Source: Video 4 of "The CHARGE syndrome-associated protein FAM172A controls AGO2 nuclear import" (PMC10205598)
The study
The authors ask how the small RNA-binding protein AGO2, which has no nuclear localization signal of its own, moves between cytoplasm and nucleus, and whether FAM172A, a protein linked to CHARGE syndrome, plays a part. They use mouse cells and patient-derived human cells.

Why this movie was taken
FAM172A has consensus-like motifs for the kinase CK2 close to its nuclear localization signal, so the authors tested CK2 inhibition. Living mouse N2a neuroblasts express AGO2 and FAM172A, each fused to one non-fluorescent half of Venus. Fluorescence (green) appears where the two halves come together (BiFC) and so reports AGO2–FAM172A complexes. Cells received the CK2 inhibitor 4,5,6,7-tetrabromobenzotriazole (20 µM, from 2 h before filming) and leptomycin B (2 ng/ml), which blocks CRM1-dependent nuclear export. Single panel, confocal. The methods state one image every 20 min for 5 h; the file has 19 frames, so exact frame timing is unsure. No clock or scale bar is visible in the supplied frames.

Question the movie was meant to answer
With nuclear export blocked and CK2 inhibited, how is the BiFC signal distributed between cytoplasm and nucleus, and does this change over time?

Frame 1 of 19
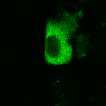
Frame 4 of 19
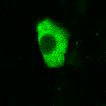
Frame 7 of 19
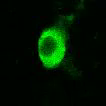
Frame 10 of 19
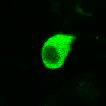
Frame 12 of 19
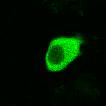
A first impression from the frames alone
AGO2–FAM172A complexes never fill the nucleus, although CRM1 export should be blocked and the cell reshapes repeatedly. Seen: the nucleus is much darker than the cytoplasm in all 19 frames, whether the cell is spread, elongated or rounded. Known: leptomycin B should trap any complex that enters and normally leaves through CRM1. According to the earlier notes, the uninhibited companion movie fills late and phosphodead FAM172A stays out. Inference: CK2 activity probably licenses net entry of the pair, perhaps by phosphorylation near the FAM172A NLS. Cytoplasmic anchoring, another inhibited kinase or a CRM1-independent exit could give the same picture. Late frames carry the evidence, since early exclusion also occurs without the inhibitor.

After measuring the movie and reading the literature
CK2 inhibitor slows, but doesn't stop, nuclear entry
In the one filmed mouse nerve-like cell with nuclear export drugged and the kinase CK2 inhibited, the AGO2–FAM172A signal stays mostly outside the nucleus in 19 of 19 frames, and the source paper already plots the effect for 23 such cells, where entry is reduced but not abolished.

The tests that would prove the cause could not be run: this is one cell, with no nuclear marker, no CRM1 reporter, no second inhibitor and no knockdown. What can be checked is the picture and its place in the paper.

The first reader saw correctly that the nucleus stays dark. Nuclear AGO2–FAM172A signal is below 40% of cytoplasmic signal in 19 of 19 frames, whatever the shape of the cell. Saturation and repeated frames do not explain it.

Still frames hide a slow gain: log2 N:C climbs from -1.79 to -1.39. It survives when only frames of similar nuclear and cell size are compared. I nevertheless hold it lightly. The ratio tracks nuclear area, the NLS-mutant cell shows a rise of similar log2 size although little import is expected there, and here the ratio falls back after frame 17. Blur from a contracting cell may account for much of it.

The comparison cells, one each, put this in scale. A wild-type cell with leptomycin B alone goes from -1.86 to +0.19, so filling is detectable. The NLS-mutant cell stays below -2.5 throughout, and the phosphodead cell drifts slightly down. Absolute levels depend on display scaling (inference).

The paper settles the status. By eye this is the example cell of Fig 5A. Fig 5B plots 23 inhibited cells: about -1.05 to -0.6 over 5 h, against about -1.2 to -0.2 with leptomycin alone, and flat without leptomycin. The text says the inhibitor significantly reduced import. So leptomycin acts in the inhibited population, which weakens 'failed export block' as a general account though not for this cell, and 'never fills' describes one excluded example while the average inhibited cell partly fills.

'CK2 licenses entry' is thus too strong; the paper's word is 'enhanced'. Its mutants support FAM172A as a target, and phosphomimetic FAM172A brings more AGO2 into nuclei. But the phosphodead form changes two acidic residues and leaves the serines intact, and a reviewer named CK2 knockdown as a test that I did not find in the passages read. Off-target drug action remains possible.

The principle is known: the same inhibitor lowers nuclear SV40 T-antigen, whose CK2 sites aid import, while RSV M responds oppositely. The finding is real, already reported and plotted, and of low interest as a discovery.

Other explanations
(1) Failed or weak CRM1 block in this cell: no reporter, so open for this cell (about 15%). Against it for the population: TBB+LMB separates from TBB+vehicle in Fig 5B.
(2) TBB acting on another target (AGO2, importins, other kinases): about 20% as main cause. No second inhibitor or knockdown in the text read; reviewer 1 named knockdown as the prediction. Phosphosite mutants argue against it.
(3) The slow brightening of THIS cell is out-of-focus cytoplasm as it contracts: about 40% that it explains much of it. For: nuclear-area correlation, a similar log2 rise in the NLS-mutant cell, reversal after frame 17. Against: size-matched frames still rise. Does not explain Fig 5B.
(4) Cytoplasmic anchoring or BiFC locking: could set baseline exclusion; Fig S3A shows cytoplasmic enrichment without drugs. Alone does not explain the drug difference.
(5) Cell-to-cell variation or late filling with no CK2 role: cannot be judged from one cell; the population difference argues against it.
(6) CRM1-independent export: no test available.

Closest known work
PMC10205598 (source, opened): same cell, same conclusion, 23-cell plot. Nothing is left as new except the wording 'slows' instead of 'never'.
PMC9317576 (opened): nearest independent paper. TBB lowers nuclear GFP-SV40 T-antigen, used as a positive control because CK2 sites aid its nuclear accumulation; it cites HCMV ppUL44 for a CK2 site flanking an NLS. Same principle; different cargo, no carried partner, no BiFC. The same paper reports the opposite for RSV M (TBB raises nuclear M).
PMC6250434 (opened): FIH enters coupled to HIF1alpha by importin beta1 and leaves by leptomycin-sensitive CRM1; same piggyback layout, no CK2 in the passages read.
PMC5570423 and PMC10899759 (abstract openings only): TNRC6A NLS with importin-alpha; AGO2 nuclear localization with cell density.

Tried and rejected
A check segmentation (picked a dim edge in frames 1-4). Repeated frames: absent in the main movie, but V2, V5 and V6 contain them and V1 is nearly static for its first ten frames, so frame number is not uniform time there. V5 frames 6-7 mis-segmented and dropped; without them and repeats it falls, -1.73 to -1.85. V6 discs rejected (which half is nucleus is unclear). V3 qualitative only. Reshaping: exclusion persists in every shape; no separate effect isolated. Searches found no independent FAM172A–CK2 paper.

